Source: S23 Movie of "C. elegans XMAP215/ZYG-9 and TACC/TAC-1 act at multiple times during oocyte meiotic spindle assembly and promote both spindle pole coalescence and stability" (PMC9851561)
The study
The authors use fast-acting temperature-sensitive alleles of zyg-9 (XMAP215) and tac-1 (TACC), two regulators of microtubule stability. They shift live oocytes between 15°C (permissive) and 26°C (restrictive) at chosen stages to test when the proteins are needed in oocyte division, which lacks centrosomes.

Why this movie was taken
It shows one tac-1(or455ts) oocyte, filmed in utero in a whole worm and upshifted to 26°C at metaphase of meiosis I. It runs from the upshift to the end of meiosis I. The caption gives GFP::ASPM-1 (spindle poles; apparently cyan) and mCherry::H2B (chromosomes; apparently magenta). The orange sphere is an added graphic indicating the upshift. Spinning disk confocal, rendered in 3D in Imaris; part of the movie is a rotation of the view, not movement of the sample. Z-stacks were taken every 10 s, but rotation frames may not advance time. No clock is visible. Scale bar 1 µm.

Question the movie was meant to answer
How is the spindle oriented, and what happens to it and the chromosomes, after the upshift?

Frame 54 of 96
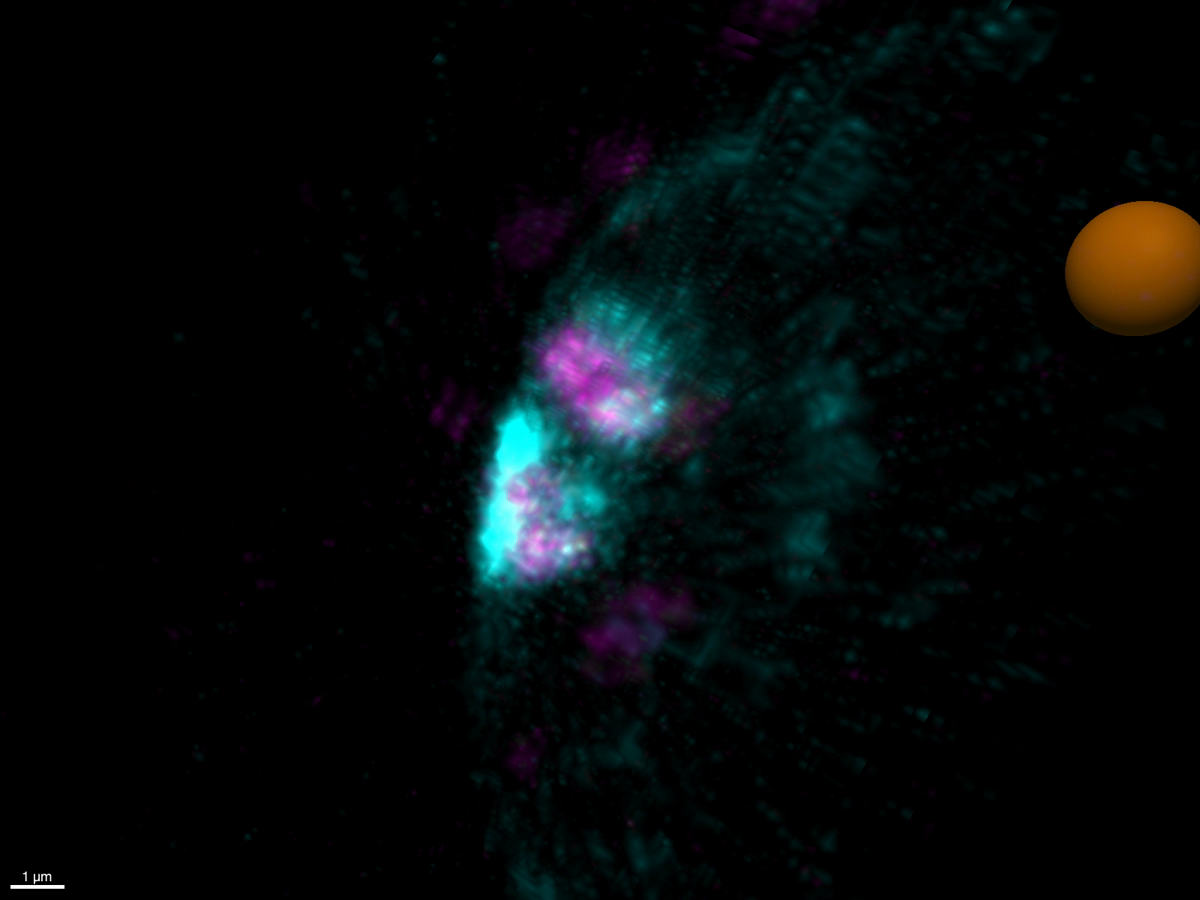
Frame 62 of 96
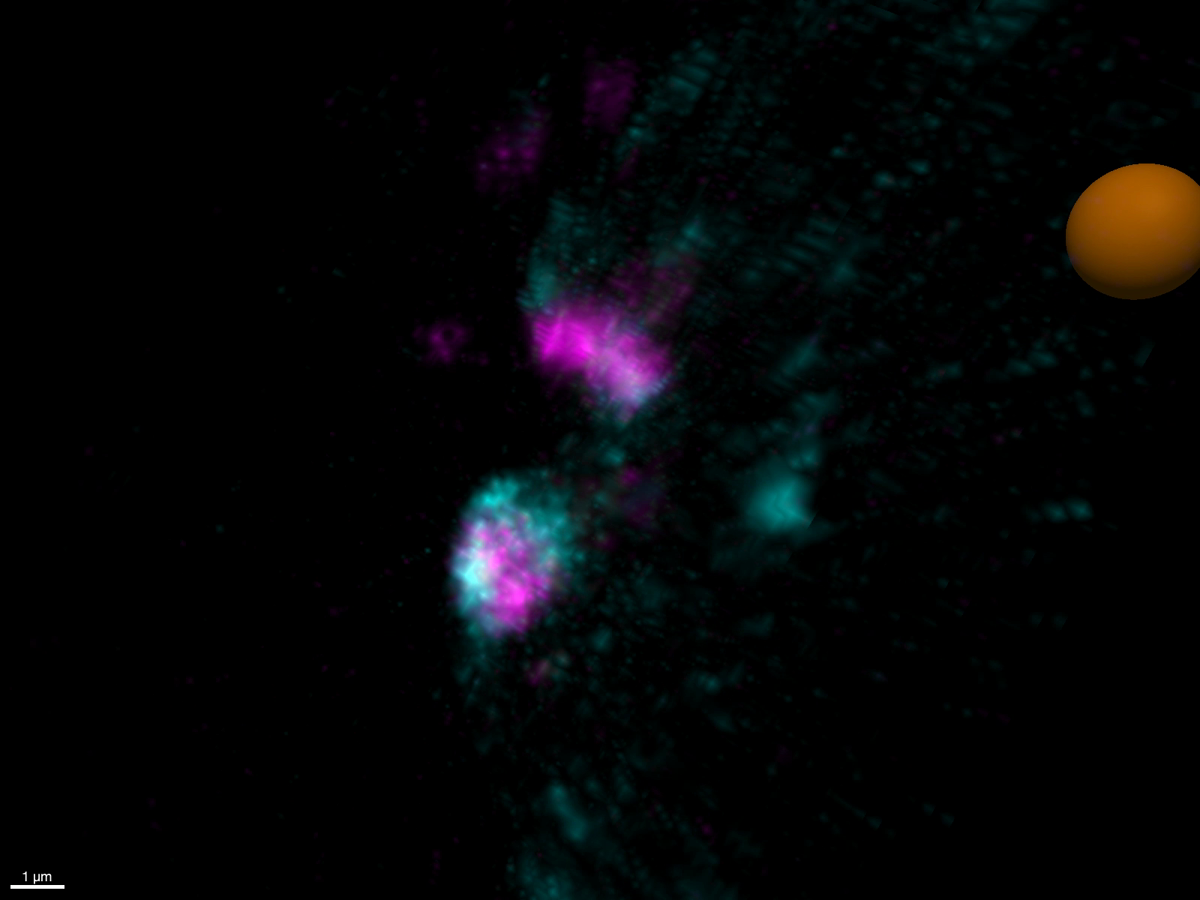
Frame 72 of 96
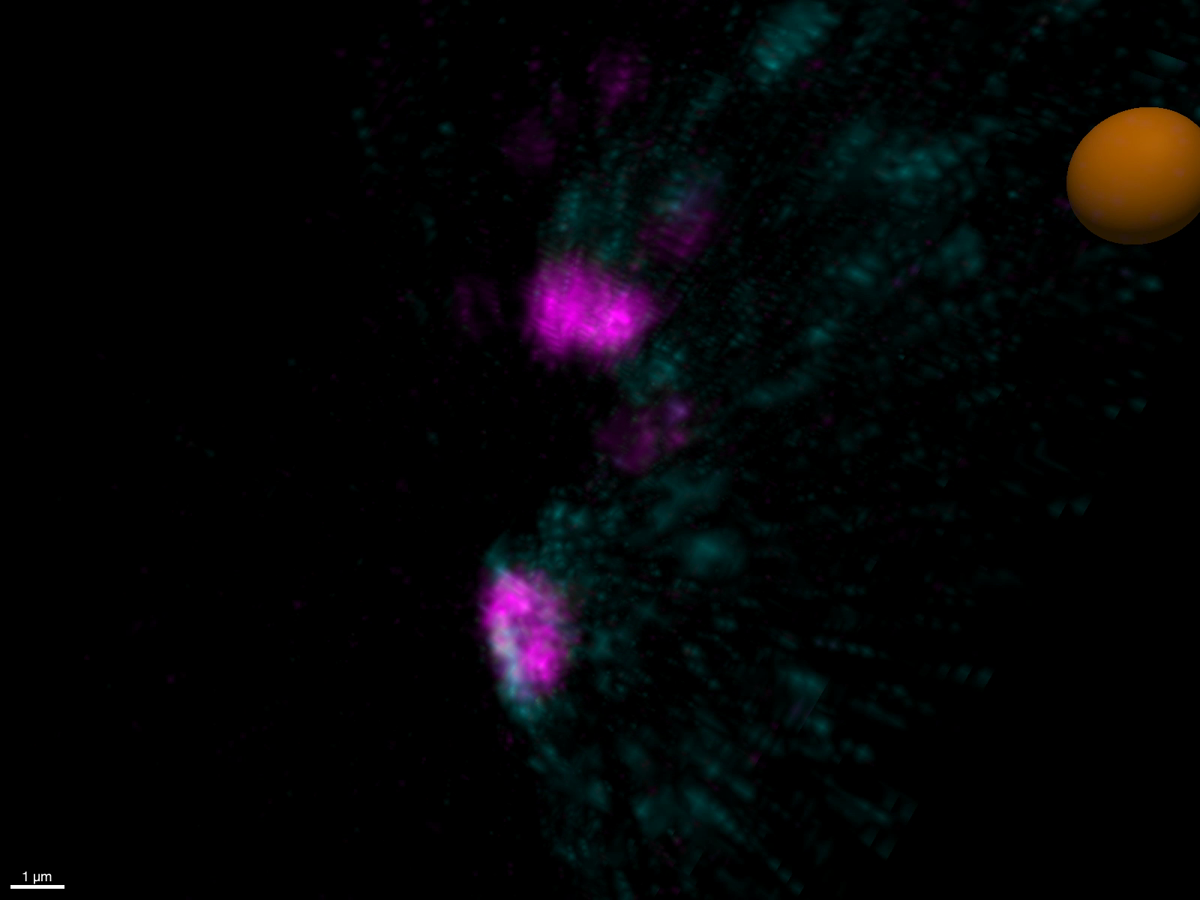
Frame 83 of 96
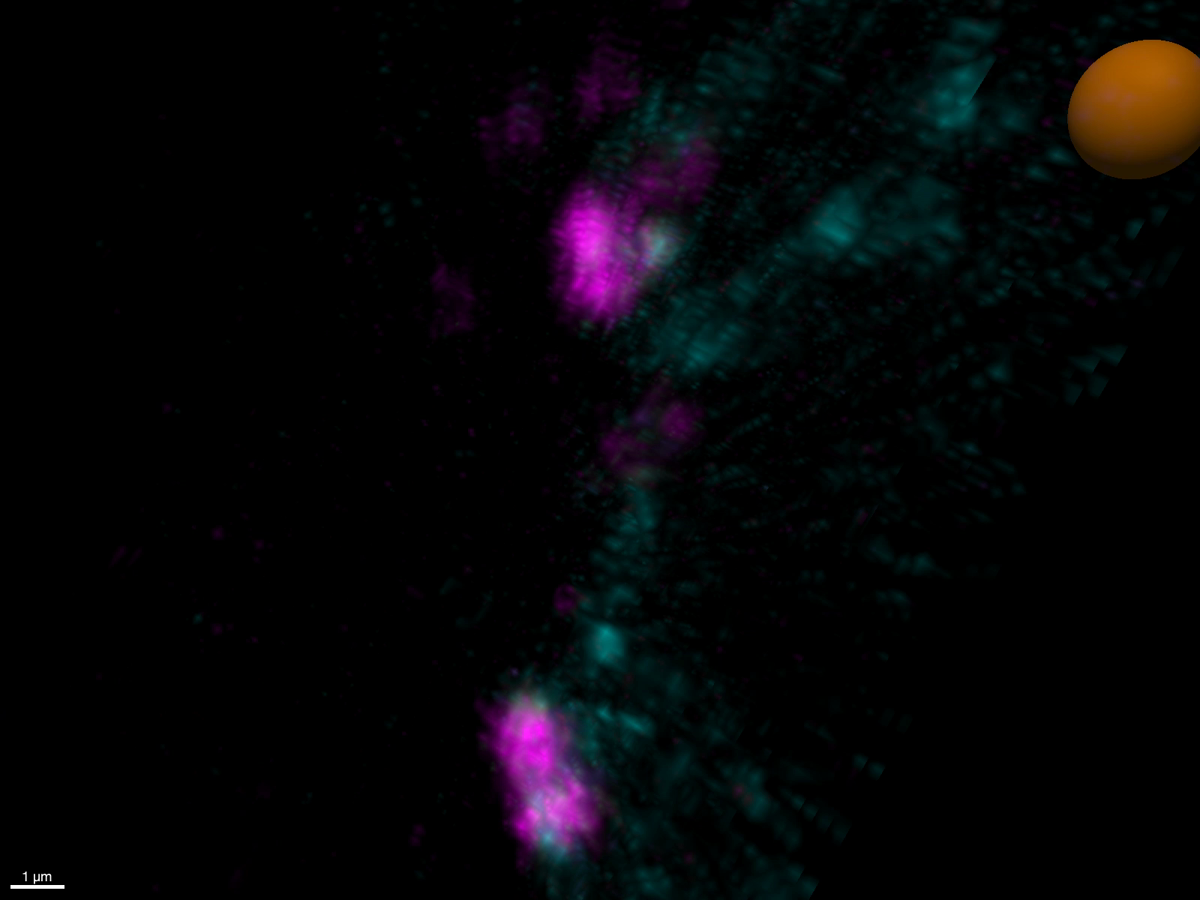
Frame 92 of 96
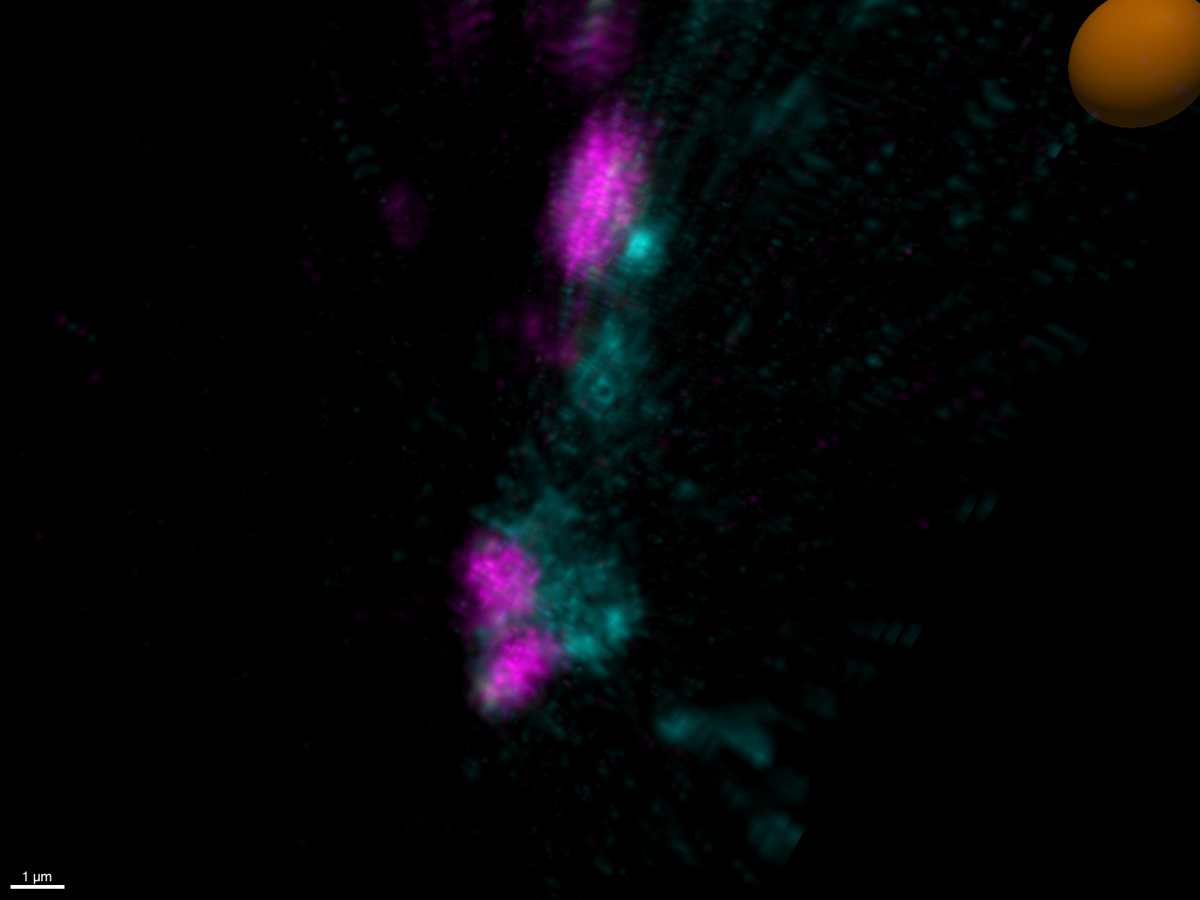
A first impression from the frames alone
The oocyte edge dents inward between the sets, then recovers without cutting either one off. Seen: the edge of the cytoplasmic ASPM-1 signal sinks up to about 2 µm inside the line joining the sets, is deepest around frames 75-81, and returns to the line by about frames 84-86. Established: polar body furrows ingress around the anaphase spindle and depend on actomyosin. Inference: this may be a furrow placed across the midzone of a spindle lying along the surface, which then regresses for want of a pole-on geometry. No membrane is labelled.

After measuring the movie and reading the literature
Egg surface dents between chromosome sets, then recovers
In one worm egg cell whose division spindle failed to turn, the edge of the visible cell signal sank inward between the two separating chromosome sets for about four minutes and then came back out, which may be a polar-body furrow that formed and gave up, although no membrane or furrow protein was labelled.

What cannot be settled comes first. No membrane, myosin or anillin is labelled, no actomyosin perturbation exists, and no matched ASPM-1 control was measured. The furrow is therefore an inference, and the cause of its regression is untested.

What is seen, in one of one oocyte: as the two homolog sets separated side by side along the cell edge, the outer limit of the ASPM-1 signal between them moved inward and later back. At five thresholds the mid edge was outside the line joining the sets in 0 of 6 earlier frames counted as inside, moved in during frames 62-83, and was outside again in nearly all of frames 84-96. The travel is about 1.5 µm at the lowest useful threshold and 2.7 µm at a middle one. Depth beyond the line is 1.3-1.5 µm at higher thresholds but only 0-0.4 µm at low ones, because dim signal remains in the notch. The dent is off-centre, toward the upper set. By matching Fig 7D, it spans about 1460-1700 s; that figure jumps from 1450 to 1800 s and draws a smooth cortex in both stills.

The best reading, at about 50%, is a polar body furrow that started and gave up. One of four other mutant movies supports it: in S24, a zyg-9 oocyte that failed extrusion, tubulin between the sets lay 1.0-2.1 µm to one side in 18 of 18 frames and within 0.8 µm in 17 of 17 later ones. The other three could not be scored. The one control stayed near the line in 10 of 10 sampled frames, but it has a different label and shift stage.

Rivals are live. An ASPM-1-poor midzone against a flat surface would explain the residual signal and the bright strand on closure; S24 argues against it only in another oocyte. The cell may have been squeezed: the sets reach 10.6 µm apart and return to 5.5 µm, and my flow test was too noisy. A dim red blob, perhaps a sperm nucleus, accompanies the dent overall (rho 0.64) but not while it deepens (rho 0.11).

The idea that it regresses for want of pole-on geometry is not supported: in the paper's table extrusion failed in 1 of 5 fully rotated, 7 of 12 partly rotated and 1 of 1 unrotated oocytes, too few to decide.

The nearest paper opened, PMC10569601, already reports single furrows that regress in zyg-9 oocytes; PMC7571700 reports regression in mei-1 oocytes. What is left as new is one unlabelled tac-1 case in utero. Myosin and membrane imaging after the same upshift, scored by spindle angle, would decide.

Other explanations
1) ASPM-1-poor anaphase midzone on a nearly flat cortex, refilled later by new ASPM-1 (about 25%). For: residual signal in the notch; near-zero depth at threshold 1; a strand appears along the line on closure. Against: the outer 1 µm also darkens to near background with no rim seen, and the threshold-1 edge itself moves about 1.5 µm inward; in S24 tubulin, which should fill a midzone, is itself displaced. S24 is another oocyte and genotype.
2) Whole-cell deformation by spermatheca, uterus or body wall (about 15%). For: separation swings 7 to 10.6 to 5.5 µm. Test tried: texture flow, too noisy, so not excluded.
3) A neighbouring cell, perhaps sperm, pushes in (about 10%). For: a dim red blob accompanies the dent; its depth correlates with apex depth over f64-92 (rho 0.64, n=26), and in S24 dim red dots fill the vacated side. Against: before f82 no correlation (rho 0.11); its position along the axis does not follow the apex (rho -0.08); it lies a median 0.76 µm to the cytoplasm side of the edge. Identity as sperm is inference.
4) Pure display or threshold artefact: unlikely for the movement, but it does affect the depth.

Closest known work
PMC10569601 (passages opened; figures not viewed): in klp-7, zyg-9 and cls-2 oocytes a contractile ring often begins, distorts, usually collapses into a single prominent furrow and ultimately regresses with failed extrusion. Same: the outcome, and zyg-9 is the partner of tac-1. Differs: ex utero, RNAi (zyg-9, klp-7), myosin labelled; tac-1 not found in the passages read except in a reference. 
PMC7571700 (passages opened): regressing or retracting furrows in mei-1 oocytes and failing rings in cls-2. Same: regression. Differs: genes, and membrane/myosin labels. 
PMC9757581 (abstract only): ZYG-9/TAC-1 and pole stability, not furrows. 
Left as new: one in utero tac-1 oocyte, upshifted at metaphase, with a furrow-like dent beside a spindle lying along the surface.

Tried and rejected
Automatic blob search caught the rims of the bright sets; replaced by positions taken partly by hand from the segmentation list, so those correlations are approximate. Texture flow was too noisy. S24 f76 was mis-segmented; tracking by continuity fixed it. My earlier statement that three thresholds agree was too strong: a check already differed at f74-80, and a check shows depth is threshold-dependent. Edges beyond the sets are noisy, with outliers, and cannot exclude wider bending. A lagging homolog was rejected as the blob: its peak is 50-100 against about 230 for the sets, and it is beside the lower set at f53-56.

